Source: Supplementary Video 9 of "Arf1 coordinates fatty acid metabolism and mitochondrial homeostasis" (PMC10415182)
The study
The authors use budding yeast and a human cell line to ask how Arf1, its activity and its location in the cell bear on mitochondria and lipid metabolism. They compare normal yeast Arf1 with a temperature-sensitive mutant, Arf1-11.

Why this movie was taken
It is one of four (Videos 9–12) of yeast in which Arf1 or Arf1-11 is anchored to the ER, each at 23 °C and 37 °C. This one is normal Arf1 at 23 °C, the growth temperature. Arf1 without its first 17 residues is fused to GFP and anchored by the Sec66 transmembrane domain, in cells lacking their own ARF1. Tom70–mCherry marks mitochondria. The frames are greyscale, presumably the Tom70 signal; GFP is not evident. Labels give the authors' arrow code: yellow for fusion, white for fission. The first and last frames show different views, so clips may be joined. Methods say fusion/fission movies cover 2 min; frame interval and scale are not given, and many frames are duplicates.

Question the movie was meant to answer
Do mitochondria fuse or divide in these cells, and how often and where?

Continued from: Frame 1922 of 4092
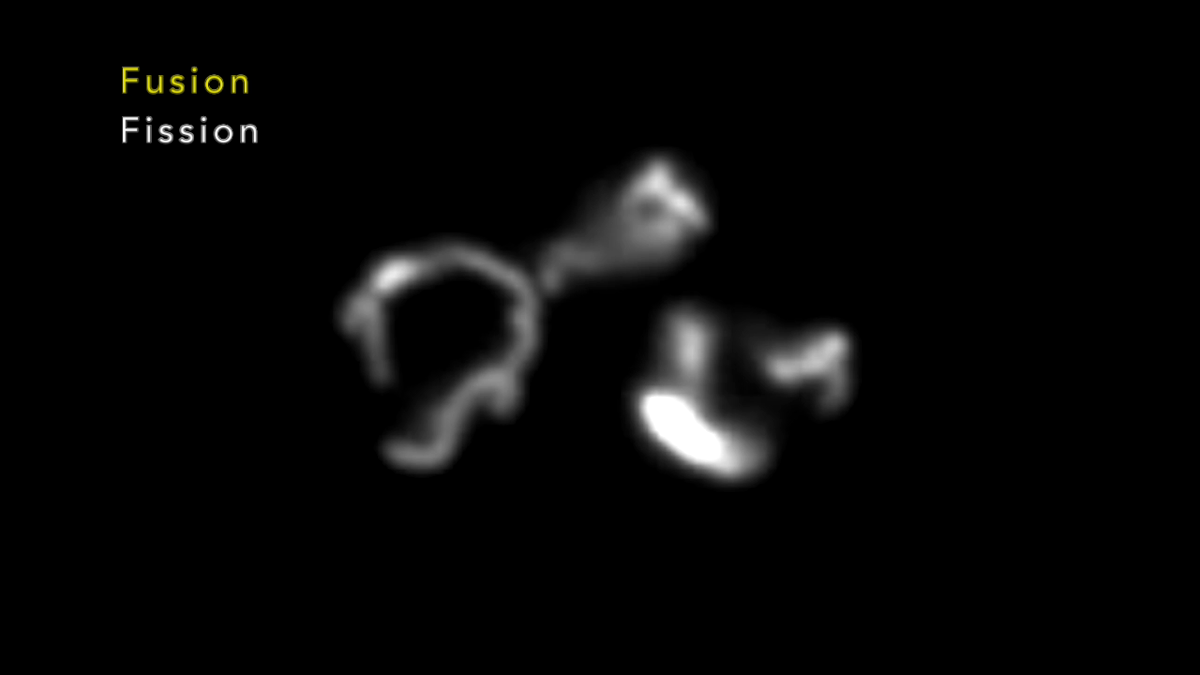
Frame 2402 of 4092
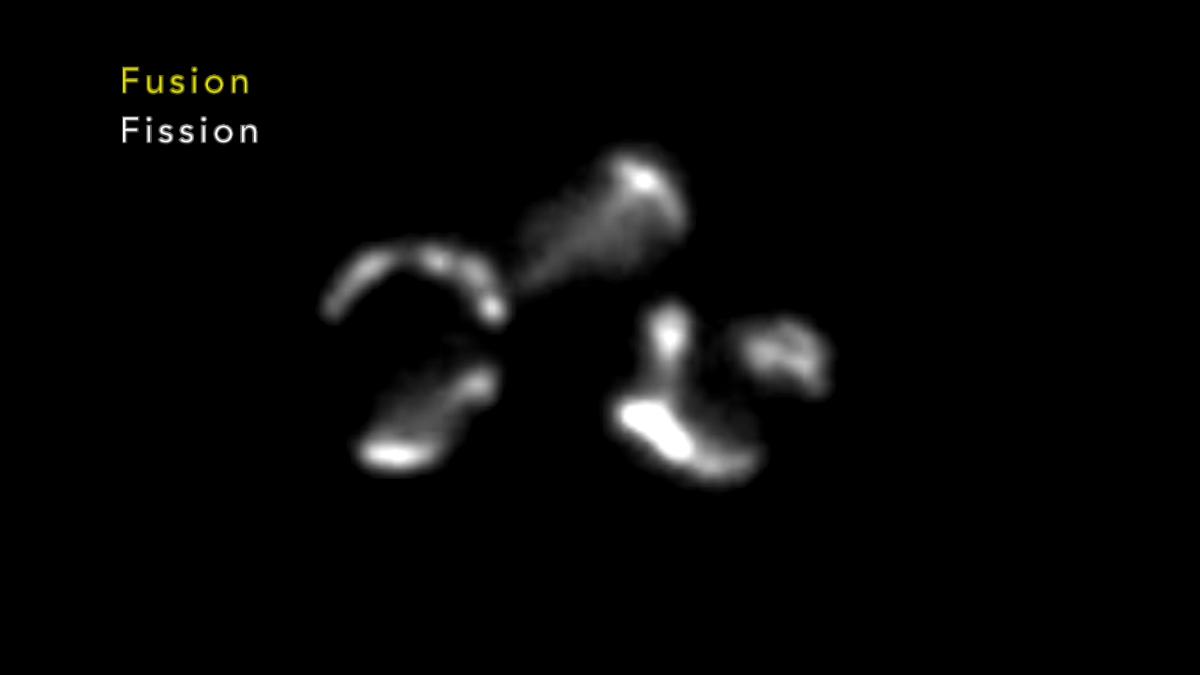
The mitochondria also fuse here. The authors mark the site where the detached arm meets the lower end of the ring. Before the outer-edge division, the arm's tip and the lower end lie apart, and the tip reaches down until they almost touch. The link at the outer edge then gives way, and within the next image or two the arm's lower tip joins the lower tubule and Tom70 signal runs smoothly between them. The cut thus leads, or at least keeps pace with, the join: the arm passes from one end of this mitochondrion to the other, moving the ring's opening rather than simply closing it. The arm then shortens but stays joined as a short limb for about a third of the clip, at one point as bright along the join as along the limb itself, before it fades into the blurred lower group. Fusion, probably driven by Fzo1, is therefore a better reading than a passing touch, though its final fate is hidden.

The outer-edge division is a replay, so the count is two marked fissions and two marked fusions. The opposite gap also recurs, unmarked. Its upper end shortens and brightens as the gap widens, which fits retraction after a break, though fading focus remains possible.

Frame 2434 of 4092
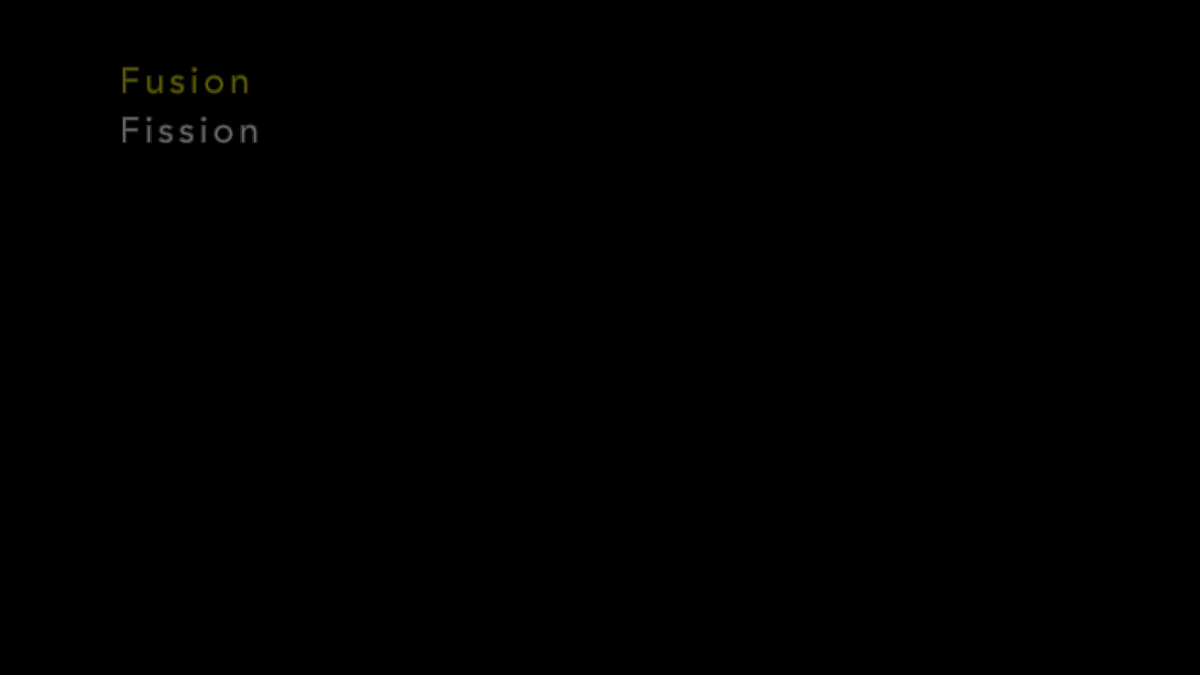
The mitochondria keep their topology until the second clip ends, with no new fusion or fission marked. The blank view that follows is an edit, not a loss of Tom70 signal or of mitochondria. These last moments repeat those seen before, so the arc's smoothing is not new evidence.

The opposite gap stays open, with the arc's bright end and the lower group's tip facing each other without rejoining. That fits a lasting break, but the site remains unmarked and a link out of focus is still possible. The lower group stays too blurred to show whether the arm's marked fusion endured. The faint taper of the upper group lies close to the arc's end without a clear join, again suggesting that proximity alone is not enough for fusion.

Over two short clips, cells with ER-anchored Arf1 show two marked fissions and two marked fusions. Both processes are therefore probably active at 23 °C, but the authors chose these clips, so the even count does not establish balanced rates.

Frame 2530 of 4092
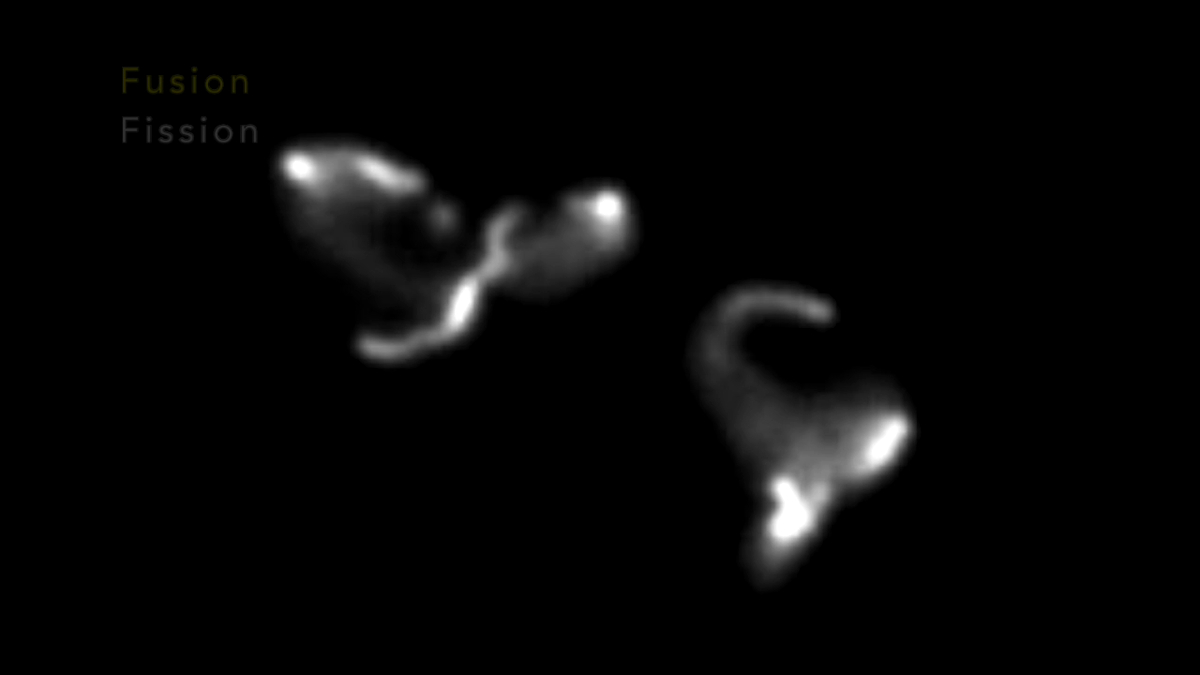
A third recording begins, titled "Movie 3", so the new anatomy is not remodelling of the previous network. With Arf1 held on the ER, mitochondria are again mainly tubular. One winding tubule runs from a free tip through a bright, thick stretch to a thin upper tip, passing where two hazy bodies of Tom70 signal meet. That narrow meeting point could be a bud neck, since yeast carry mitochondria into buds along actin, but no cell outline confirms it.

A second tubule, bright at its far end, points toward this upper tip, with a small, faint spot in the gap between them. The spot could be a separate fragment or part of a link out of focus; these ends could fuse if they met, but are not joined now. Farther off, probably in another cell, a hooked tubule ends freely and fades toward two bright clumps, so its connections are uncertain. No event is marked yet, and the count stays at two fissions and two fusions.

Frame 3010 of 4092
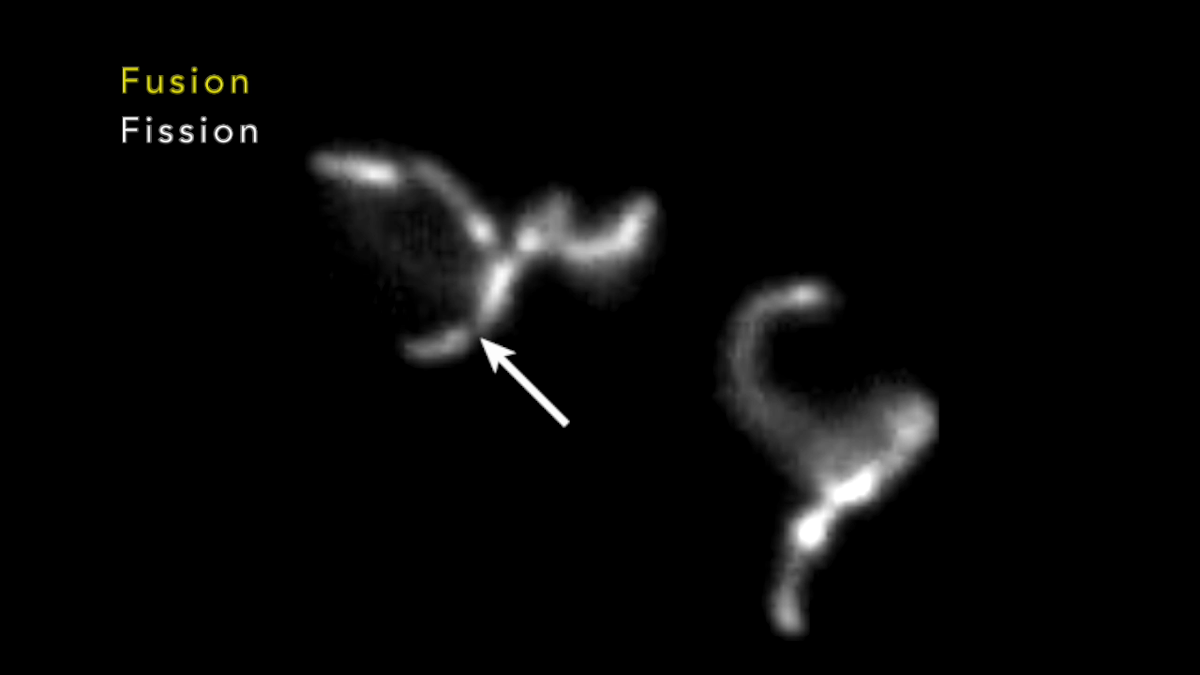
The mitochondria divide again, at the elbow where the winding tubule's thick stretch meets its thin free end. The authors mark this site well before the Tom70 signal breaks; the tubule then parts into a short fragment and the thick stretch. By the end the two tips lie close together again, with a dim link re-forming between them, so the cut, probably by Dnm1, may be followed by renewed contact. This makes three marked fissions and two marked fusions.

The second tubule extends across its gap, apparently taking in the faint spot, and meets the winding tubule in a Y-shaped junction. The junction keeps a dim waist behind the second tubule's bright tip, but it does not fall back to the dark gap seen before contact; it lasts more than half the clip. That fits fusion, although it is unmarked and a tight contact could look the same.

In the probable neighbouring cell, the hook's tip meets the far bright clump, closing a ring. The junction then fades, re-forms twice more for shorter spells, and finally opens as its ends retract. This looks like repeated contact or transient fusion at one site, but it is unmarked, and focus shifts also alter this cell: its lower clump sharpens into a tubule.

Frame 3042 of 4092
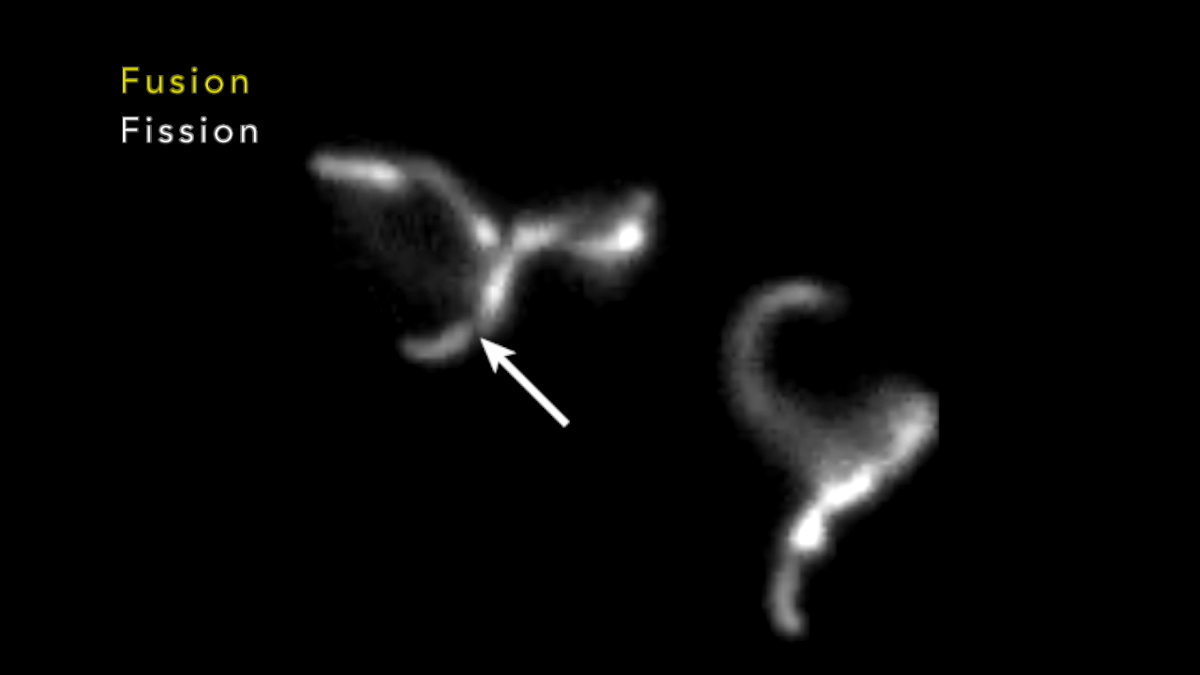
The divided mitochondrion partly regains contact at its cut. The short fragment and the thick stretch lie tip to tip at the marked elbow, and a dim bridge of Tom70 signal now links them, clearly stronger than the gap left by the division but weaker than the tubule before it. A notch remains, so this could be renewed contact, an early refusion or two tips too close to separate in the image; no fusion is marked.

The livelier change is across the possible bud neck, where the winding tubule's far part rearranges. A bright piece beside the neck first stands apart from a thin strand below it, then drops into line with the thick stretch, while Tom70 signal gathers into a bright spot farther out. Faint upper and lower strands suggest a folded or looped tubule swinging around, probably moved along actin. A turn through the focal plane could brighten the spot without adding membrane, so I count no fusion here.

The second tubule keeps its dim-waisted link to the thick stretch, so its Y-shaped junction has not come apart. In the probable neighbouring cell, the hook's tip dims and stays free, and the narrow waist between the bright clumps holds. The count stays at three marked fissions and two fusions.

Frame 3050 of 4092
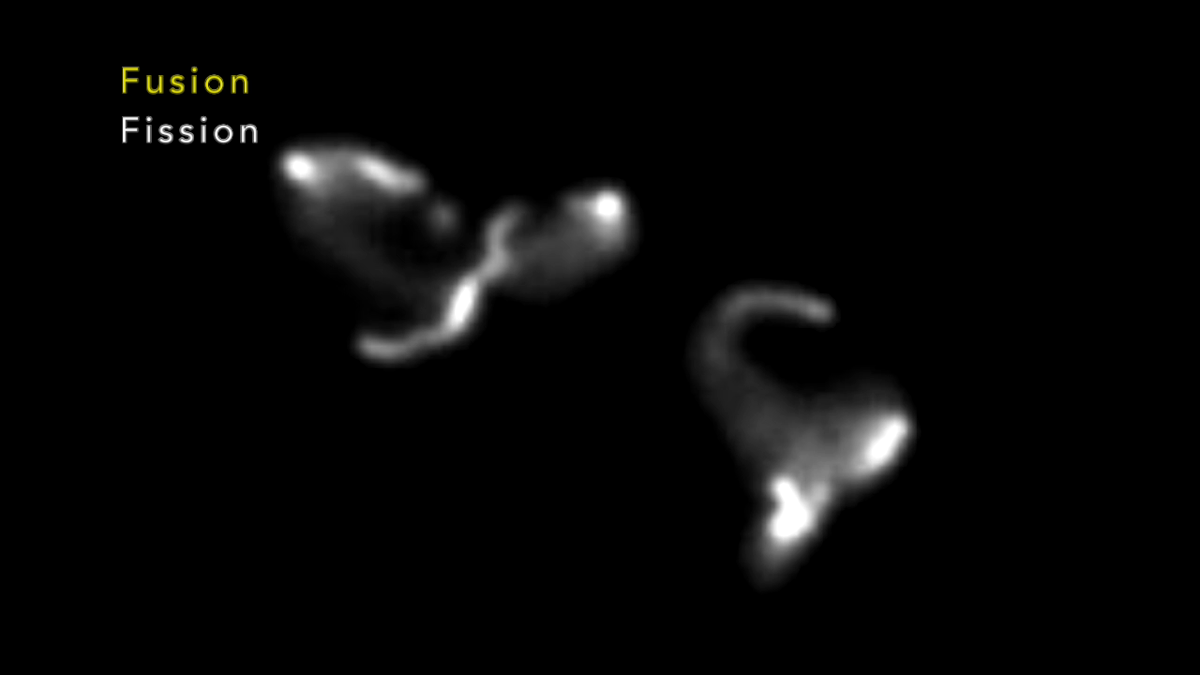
The divided mitochondrion has not suddenly been made whole here; the third clip has almost certainly restarted. Just before the reset, with the arrow gone, the elbow still shows a notch crossed only by a dim bridge. Then the winding tubule is whole again from its free tip, and the second tubule has withdrawn behind its faint spot. In the probable neighbouring cell, the bright tubules become two separate clumps in the same step. Fusion works locally on tips that meet and could not reset unconnected mitochondria in two cells at once.

The count therefore stays at three marked fissions and two fusions. Whether the elbow division would have lasted is open, because its tips were coming back into contact when the clip ended. The return to the start does show that the body beyond the possible bud neck already held a bright Tom70 spot, so the later one need not mean new mitochondrial material arriving. If the replay marks another event, the second tubule's Y-shaped junction and the hook's closure are candidates.

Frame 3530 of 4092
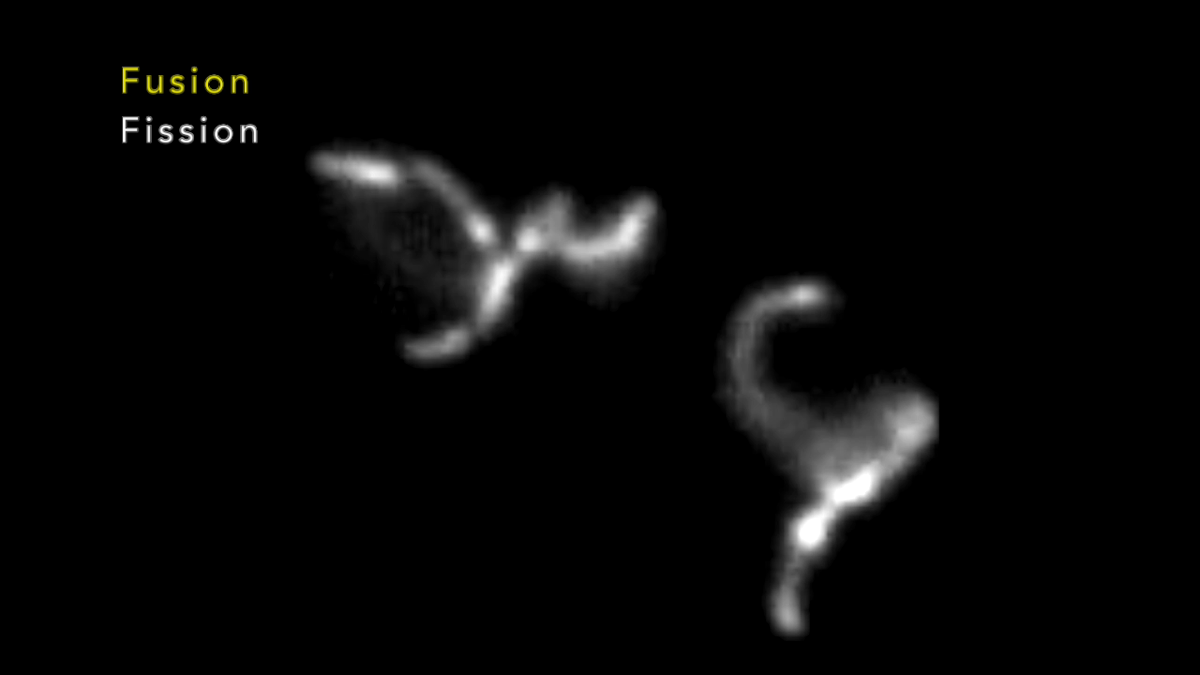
The mitochondria fuse before they divide in this replay. The authors mark fusion where the second tubule meets the winding one near the possible bud neck. The second tubule lengthens across the gap, its tip nears the thick stretch's upper end, and Tom70 signal then runs into a Y-shaped junction. This fits tip-to-side fusion, probably Fzo1-driven at the outer membrane. The junction persists while the elbow divides, so the thick stretch gains one partner and then sheds another, changing the network's connections. The waist behind the tubule's bright tip brightens and dims but never returns to the dark gap seen before contact, so this is the longest-lived join so far; the waist could still be tight apposition rather than one shared membrane.

Just before the fusion, the winding tubule briefly gaps at the neck and reconnects, unmarked; turning through focus could explain that. The neighbouring cell's hook again closes its ring, loses and regains contact, and parts, also unmarked.

The elbow fission is a repeat, so the count becomes three marked fissions and three marked fusions.

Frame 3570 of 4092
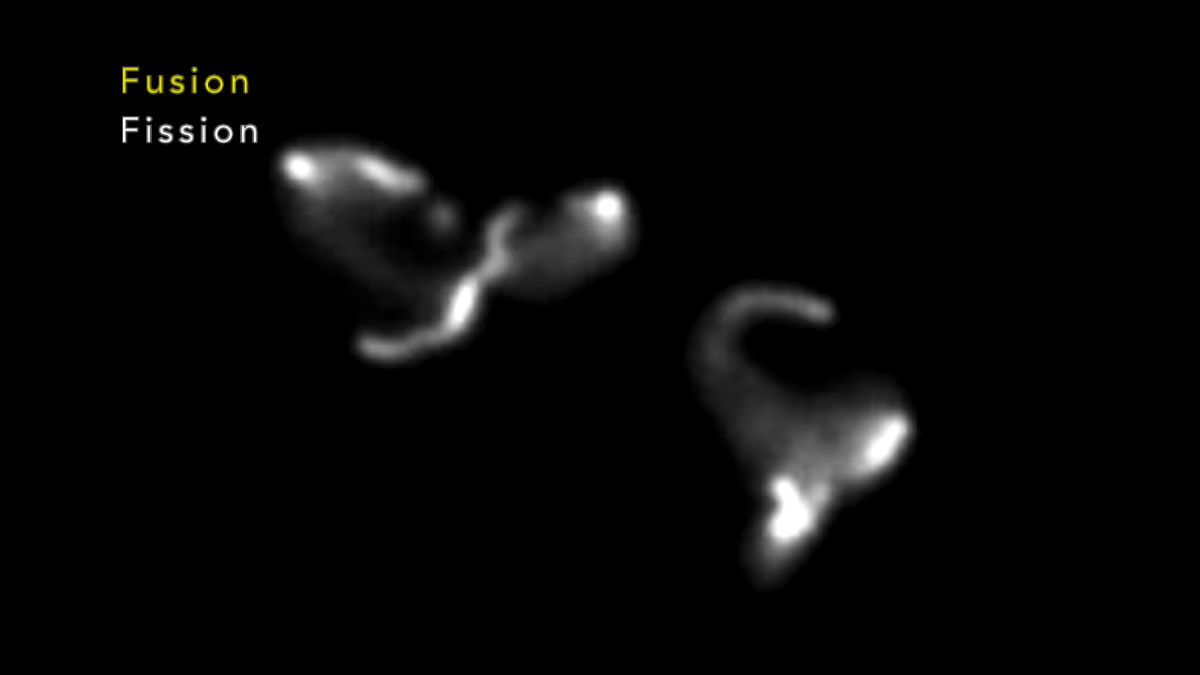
The mitochondria hold their connections to the end of this pass, then the third clip almost certainly starts again, so nothing new has divided or fused. In the closing moments the second tubule's tip stays linked to the thick stretch by its dim waist, near the possible bud neck. The tip does not retract and the waist does not darken, so the marked fusion has probably held for the rest of the clip, although tight contact is not excluded. The fragment at the elbow lies tip to tip with its former partner, with a dim bridge between them that is weaker than the original tubule. The swinging of the tubule beyond the neck repeats what was seen before.

With the restart, the elbow is whole, the second tubule is back behind its faint spot, and the neighbouring cell's bright tubule is again two clumps, a simultaneous change that local fusion could not produce. The count stays at three marked fissions and three fusions. Another pass suggests a further event to mark, perhaps the hook's closure or parting in the neighbouring cell.

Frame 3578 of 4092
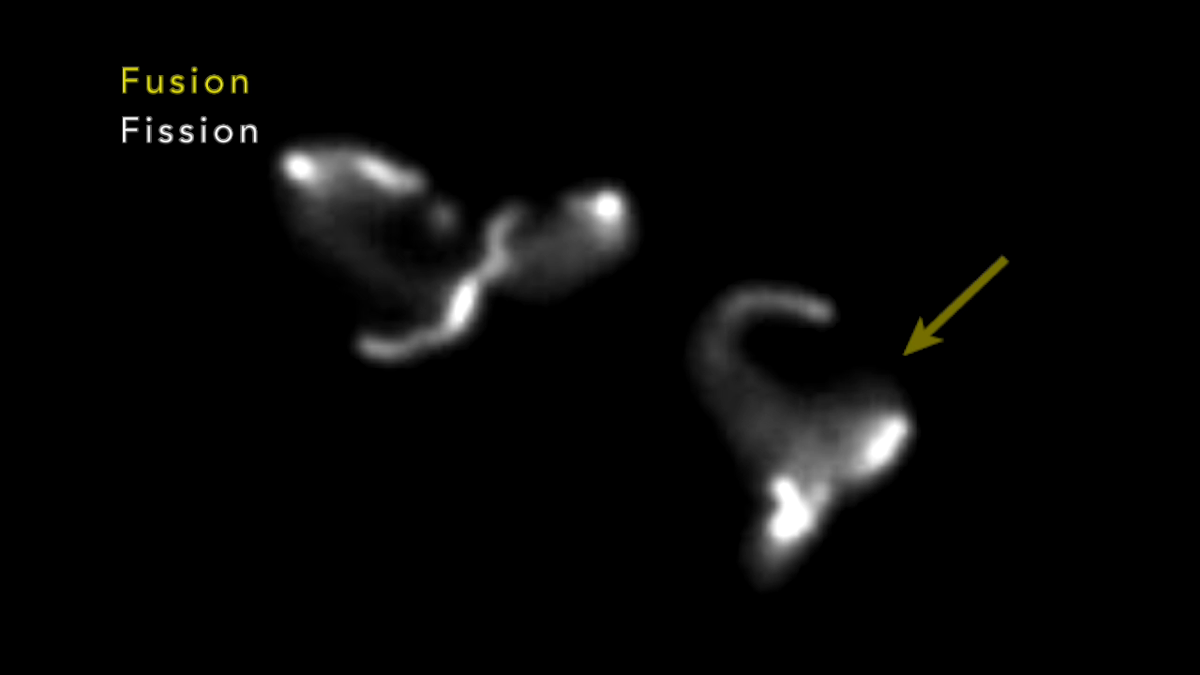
The mitochondria have not changed: every tubule keeps its starting position. What is new is the authors' fusion mark, which appears at the gap between the hook's free tip and the far bright clump in the probable neighbouring cell. This is where the ring closed in the earlier passes, so the mark favours real fusion over the tethering I left open, and it supports the guess that this replay would mark that site.

The two partners are still well apart, with no Tom70 signal bridging them, so one or both must extend or move, probably along the cortex, before Fzo1 on opposing outer membranes could engage. Because this tubule fades back toward the clumps, the join may link two ends of one mitochondrion rather than two separate ones, though that connection is too hazy to confirm. Until the closure is seen again, I keep the count at three marked fissions and three fusions. Whether the later parting is also marked will bear on how long the join lasted.

